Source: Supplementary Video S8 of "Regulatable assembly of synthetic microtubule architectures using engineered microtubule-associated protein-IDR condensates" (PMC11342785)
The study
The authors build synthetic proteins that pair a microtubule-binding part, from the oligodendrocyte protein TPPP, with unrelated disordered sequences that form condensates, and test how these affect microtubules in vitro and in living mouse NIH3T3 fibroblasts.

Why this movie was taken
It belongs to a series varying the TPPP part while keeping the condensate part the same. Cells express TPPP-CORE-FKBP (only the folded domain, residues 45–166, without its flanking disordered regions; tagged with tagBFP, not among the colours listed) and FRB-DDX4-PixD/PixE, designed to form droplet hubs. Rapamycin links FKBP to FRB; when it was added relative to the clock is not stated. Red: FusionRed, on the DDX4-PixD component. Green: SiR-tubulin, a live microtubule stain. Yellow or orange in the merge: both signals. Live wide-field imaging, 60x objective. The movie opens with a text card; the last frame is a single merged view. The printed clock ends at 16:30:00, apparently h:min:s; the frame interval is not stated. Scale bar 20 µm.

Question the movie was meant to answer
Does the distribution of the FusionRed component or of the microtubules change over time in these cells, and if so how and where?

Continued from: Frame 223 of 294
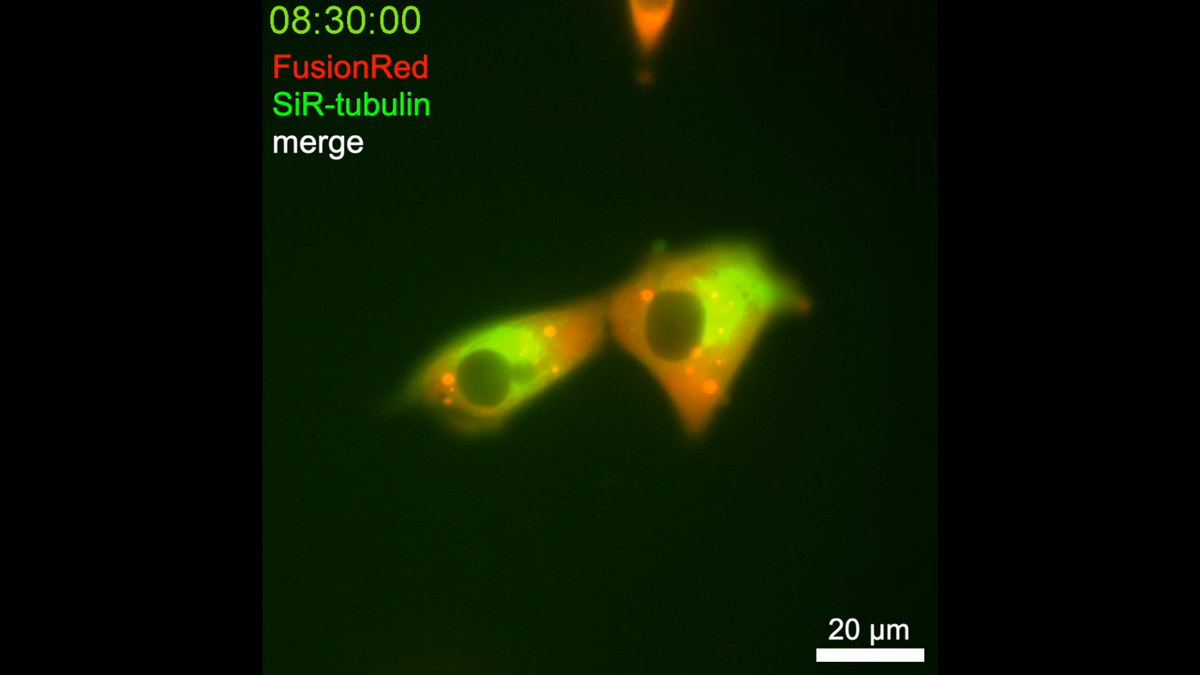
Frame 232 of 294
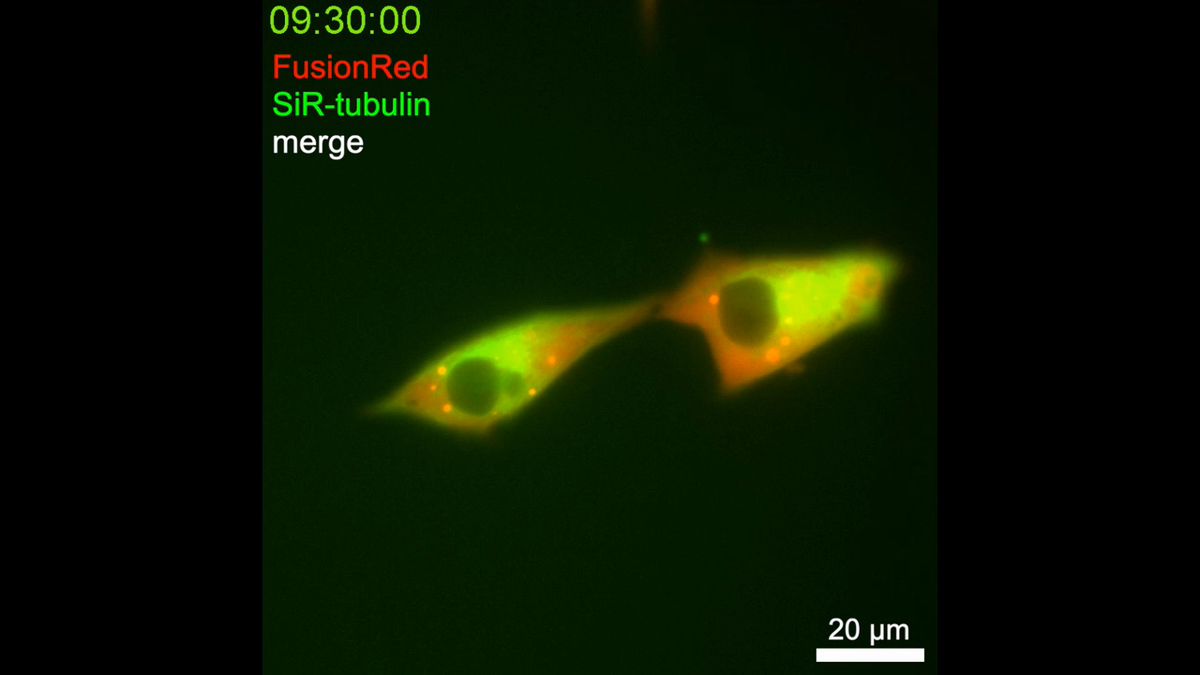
The central fibroblast now migrates in the direction its microtubule mass faced, which favours ordinary front–rear polarity over bundling as the main cause of that mass. The cell advances over the hour with its nucleus, which moves about 8 µm in the last half hour, trailing the dense SiR-tubulin array that lengthens into the new front. Wound-edge fibroblasts often position the centrosome this way. No thick bundles are resolved, though weak crosslinking could still help pack the array. FusionRed remains rich at the rear and also fills a tubulin-poor patch near the leading tip, probably soluble protein in thicker cytoplasm or a ruffle.

The junction with the left cell holds but stretches into a narrow bridge, and the left cell elongates under probable tension, with microtubules reaching farther along its upper edge.

Two hubs in the central cell's tail touch at nine hours and appear as one round punctum half an hour later, consistent with liquid-like fusion. The SiR-tubulin-positive speck now sits clear of the cell yet has followed it, as expected if a remnant of the thread still tethers it. The upper cell briefly extends a strand, then almost leaves view.

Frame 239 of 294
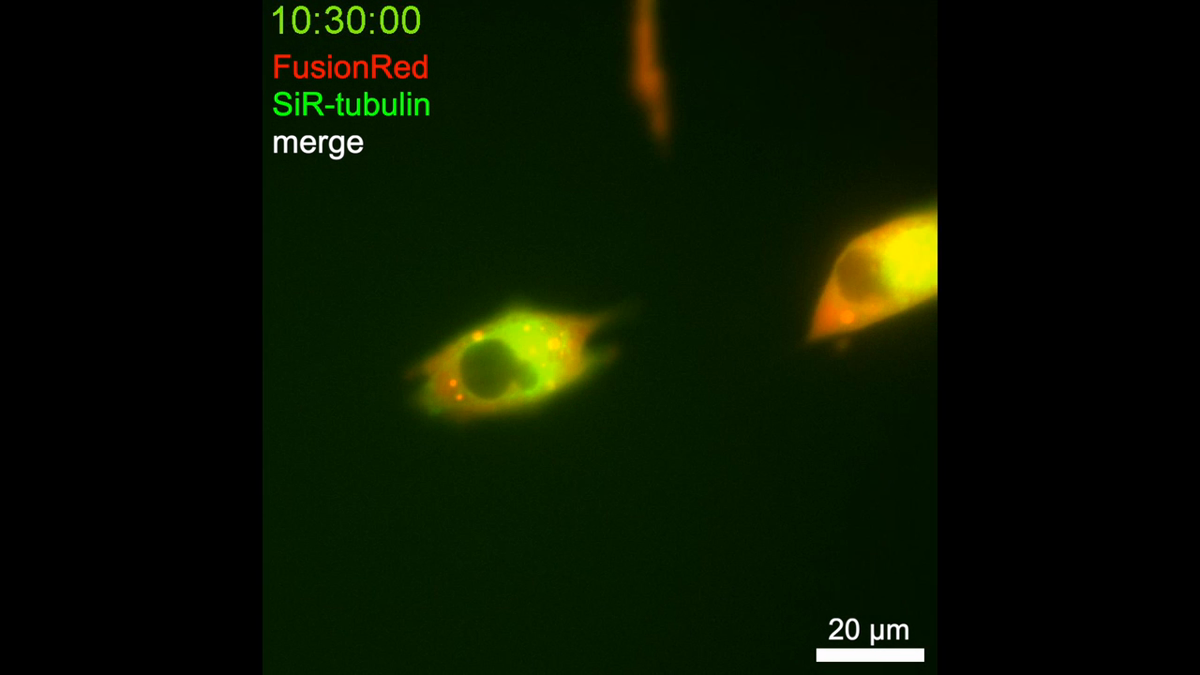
The contact between the two lower fibroblasts gives way under probable tension, and the central cell's nucleus then moves forward about four times faster. At ten hours the bridge still holds, but a dark cleft separates the two cells' cytoplasm. By ten and a half hours it has parted, and the nucleus has advanced roughly 20 µm, against about 5 µm in the preceding half hour. Stored actomyosin tension and rear release probably drive this jump. The left cell recoils into a shorter body with ragged, probably retracting ends, while its own nucleus hardly moves.

Microtubules become densely packed ahead of the central nucleus, and FusionRed brightens there too, so the two signals now overlap. Hub recruitment is possible, but a contracted, thicker cell would raise both, and no bundles are resolved.

The central cell's two hubs near its tail separate rather than fuse, so proximity alone does not ensure merging. The left cell's small dark body now looks continuous with the nucleus, favouring a nuclear lobe. The upper cell sends a FusionRed-rich, tubulin-poor process back into view.

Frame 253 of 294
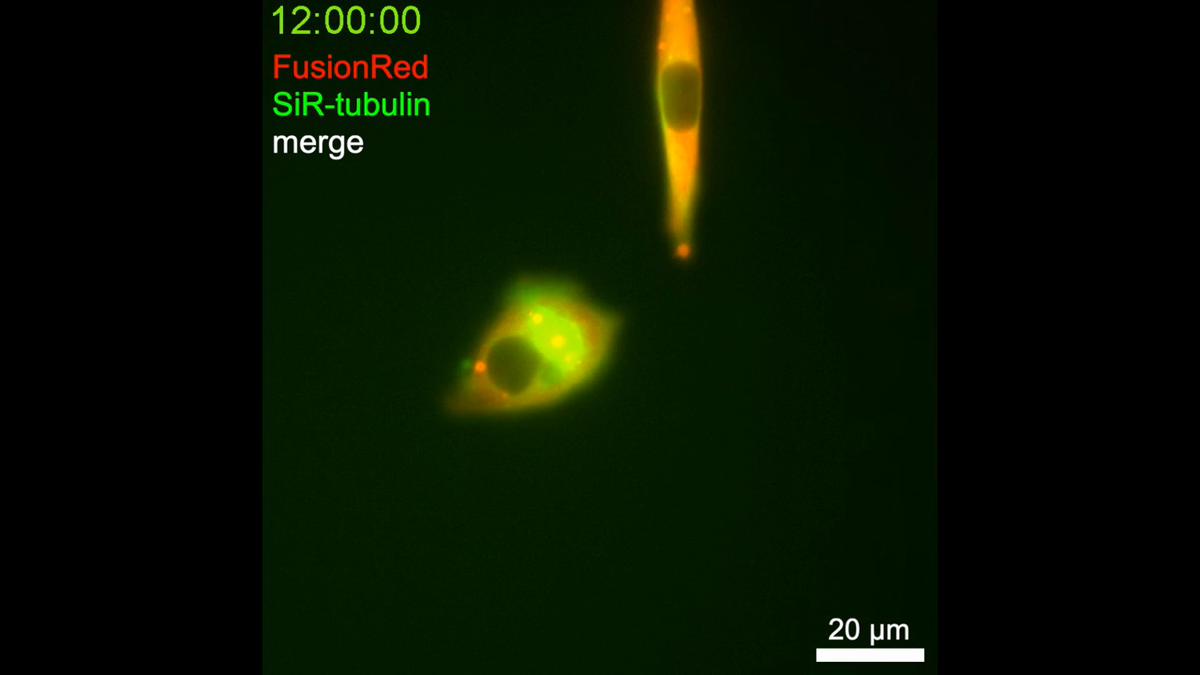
The left fibroblast packs its microtubules into a compact mass beside the nucleus, while the upper cell stretches into a bipolar spindle. In the left cell, SiR-tubulin gathers progressively between nucleus and far edge by twelve hours, as a new tubulin-containing lobe spreads outward. Hub-linked TPPP-CORE may help pack the array, but a centrosome-centred array or thick cytoplasm fits equally well, and no bundles are resolved. Two hubs near its tail give way to one by eleven and a half hours, consistent with fusion or focus loss; hubs over the mass look yellow, probably from overlap.

The upper cell advances with its nucleus trailing a long process. Its FusionRed-rich, tubulin-poor tip forks, as if exploring, then draws in to one small round FusionRed body, either a hub or a collapsed tip. SiR-tubulin runs along the flanks of its nucleus and process while FusionRed fills the cytoplasm, so hub protein still traces no filaments.

The central cell leaves view, keeping a large round hub in its FusionRed-rich rear.

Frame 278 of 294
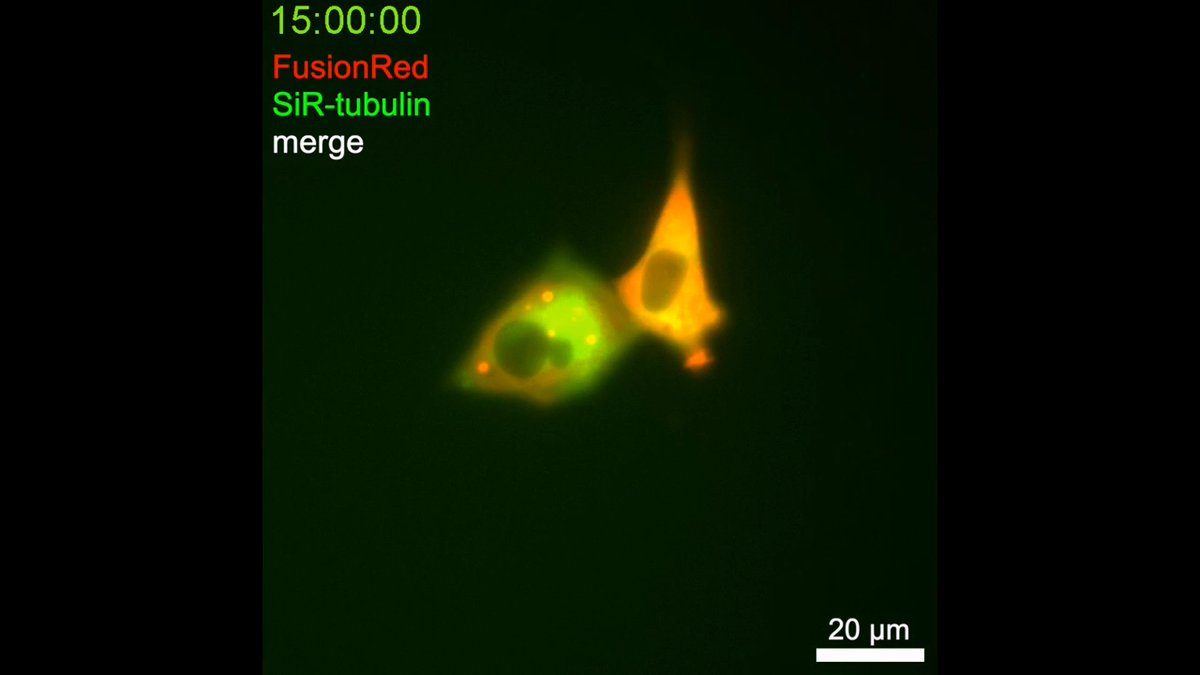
The upper fibroblast meets the left cell, and its body is then pulled forward abruptly. Its process lengthens by thirteen hours, with SiR-tubulin filling the neck behind a tubulin-poor, FusionRed-rich tip. The tip bends toward the left cell and touches it by fourteen and a half hours. In that last half hour the nucleus has swung about 6 µm sideways without going forward; in the next it advances about 28 µm as the rear collapses into a thin tail. Adhesion at the front, actomyosin contraction and rear release probably drive this. The round FusionRed body at the tip became the extending tip, so it was more likely collapsed cytoplasm than a hub.

The left cell rounds up, then re-spreads toward its neighbour, yet its dense microtubule mass persists. That fits weak crosslinking or a stable centrosomal array, but no bundles are resolved. Hubs remain round and trace no filaments; two adjoining hubs at its near side appear as one by fifteen hours, consistent with fusion or focus loss.

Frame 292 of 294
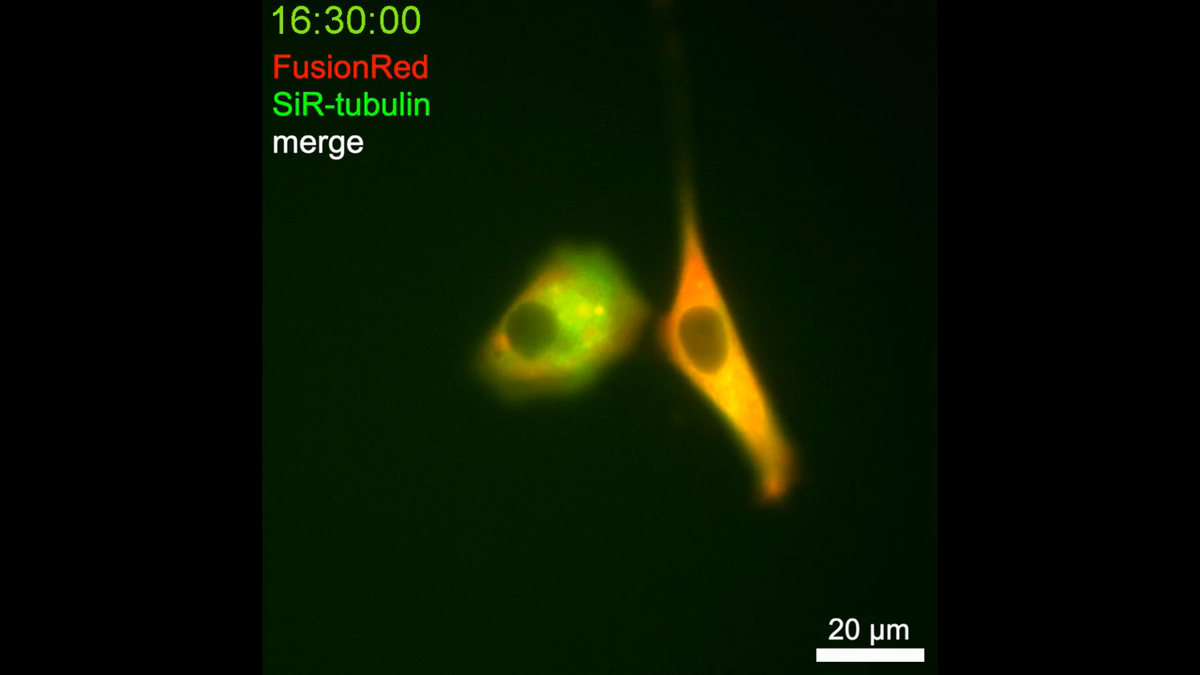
The upper fibroblast turns away from its neighbour and migrates past it, a redirection after contact that resembles contact inhibition of locomotion. Its FusionRed-rich tip broadens by fifteen and a half hours, then drives out as a long arm filled with SiR-tubulin. The nucleus follows with growing steps, roughly 1, 4 and 8 µm per half hour, while the contact narrows and a gap opens by the end. The rear tail becomes longer, probably because its far end stays anchored. Both labels overlap in the arm, but FusionRed traces no filaments.

The left cell's microtubule mass loosens partly into a wispy mesh by sixteen hours, its dense area shrinking by about a fifth, but a compact core remains beside the nucleus and looks as large as before at the end. The array is thus remodelled rather than dispersed, which fits a centrosome-centred array as well as weak crosslinking. The cell's hubs change in number before several blur or disappear, and its small dark body fades; the cell is also blurrier in the last view, so defocus probably explains both.

Across the movie, hub protein leaves nuclei and forms round puncta, while microtubule packing mostly follows cell shape and movement. Any partial bundling is not resolved here.

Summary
DDX4-PixD and PixE should assemble into hubs that, once rapamycin links them to TPPP-CORE, might add up many very weak microtubule contacts; in other work the core alone neither bound nor bundled microtubules (PMC4542545). At 0 h, FusionRed was mostly diffuse and slightly richer in nuclei than in cytoplasm, with a few small puncta. Nuclear signal was falling by 0.5 h and was at 0.6–0.7 of the cytoplasmic level in all three cells by 2 h, while round cytoplasmic hubs became clearer and persisted. Some touching hubs later appeared as one, consistent with fusion, but hub numbers also rose at times.

SiR-tubulin began as wispy perinuclear fibres and became denser beside the two lower nuclei by about 4–6 h. Its mean level in the cells more than tripled by 6 h and then stayed level, so dye uptake explains much of the rise. The masses then opened, shifted or compacted as the cells spread, contracted and moved. The central cell polarized its array at 8–9.5 h and parted from the left cell by 10.5 h. The upper cell touched the left cell by 14.5 h, then turned past it by 16.5 h. The left cell's mass loosened partly at 16 h but kept a compact core.

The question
Both distributions change. FusionRed goes from filling cytoplasm and nuclei (frame 91) to being depleted from nuclei (mostly by 2 h, before frame 176), with round cytoplasmic hubs, and never visibly coats filaments. Microtubules gather beside nuclei in the lower cells (frames 184–214), then rearrange with cell shape and migration (frames 223–239), and a compact array remains in the left cell at the end (frame 292).

Companion movies with full-length TPPP make a useful contrast. There FusionRed leaves round hubs for filaments within about half an hour to two hours, and thick, doubly labelled rings form around the nucleus. The same kind of imaging therefore reveals coating when it happens, and the core does far less here. In one of those movies, neighbours with little FusionRed also show brightening perinuclear SiR-tubulin, so dense perinuclear microtubules alone do not prove hub action.

The movie answers the question partly. Redistribution is clear, but the authors' "partial" bundling is not resolved: wide-field haze, dye uptake, thick cytoplasm and a display ceiling in the brightest masses could hide or mimic it, overlap does not prove binding, and rapamycin timing is unstated.

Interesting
First, FusionRed drains from the nuclei, mostly within two hours. This could report rapamycin-driven cytoplasmic retention, since in a companion movie a core–mCherry–Cry2 fusion is itself kept out of the nucleus. Hubs too large for nuclear pores, or PixD–PixE reassembling after light exposure, would also fit. I am confident of the change, but not the cause. Time rapamycin addition, use a non-binding FRB mutant, control light exposure, and measure nuclear-to-cytoplasmic ratios.

Second, the central nucleus jumps about 20 µm in half an hour as its cell parts from the left cell, and the upper nucleus about 28 µm after meeting that cell. Stored contractile tension may be released when an adhesion gives way. The jumps are clear, but the mechanism is a guess. Label myosin and adhesions, cut contacts by laser, or inhibit myosin.

Third, a small body beside the left nucleus loses FusionRed in step with that nucleus and seems continuous with it at 10.5 h. A nuclear lobe or micronucleus sharing the same transport fits better than a vacuole. Its fading at 16.5 h probably reflects defocus. My confidence is moderate that it is nuclear. Image chromatin and lamin in three dimensions, with and without microtubule depolymerization.

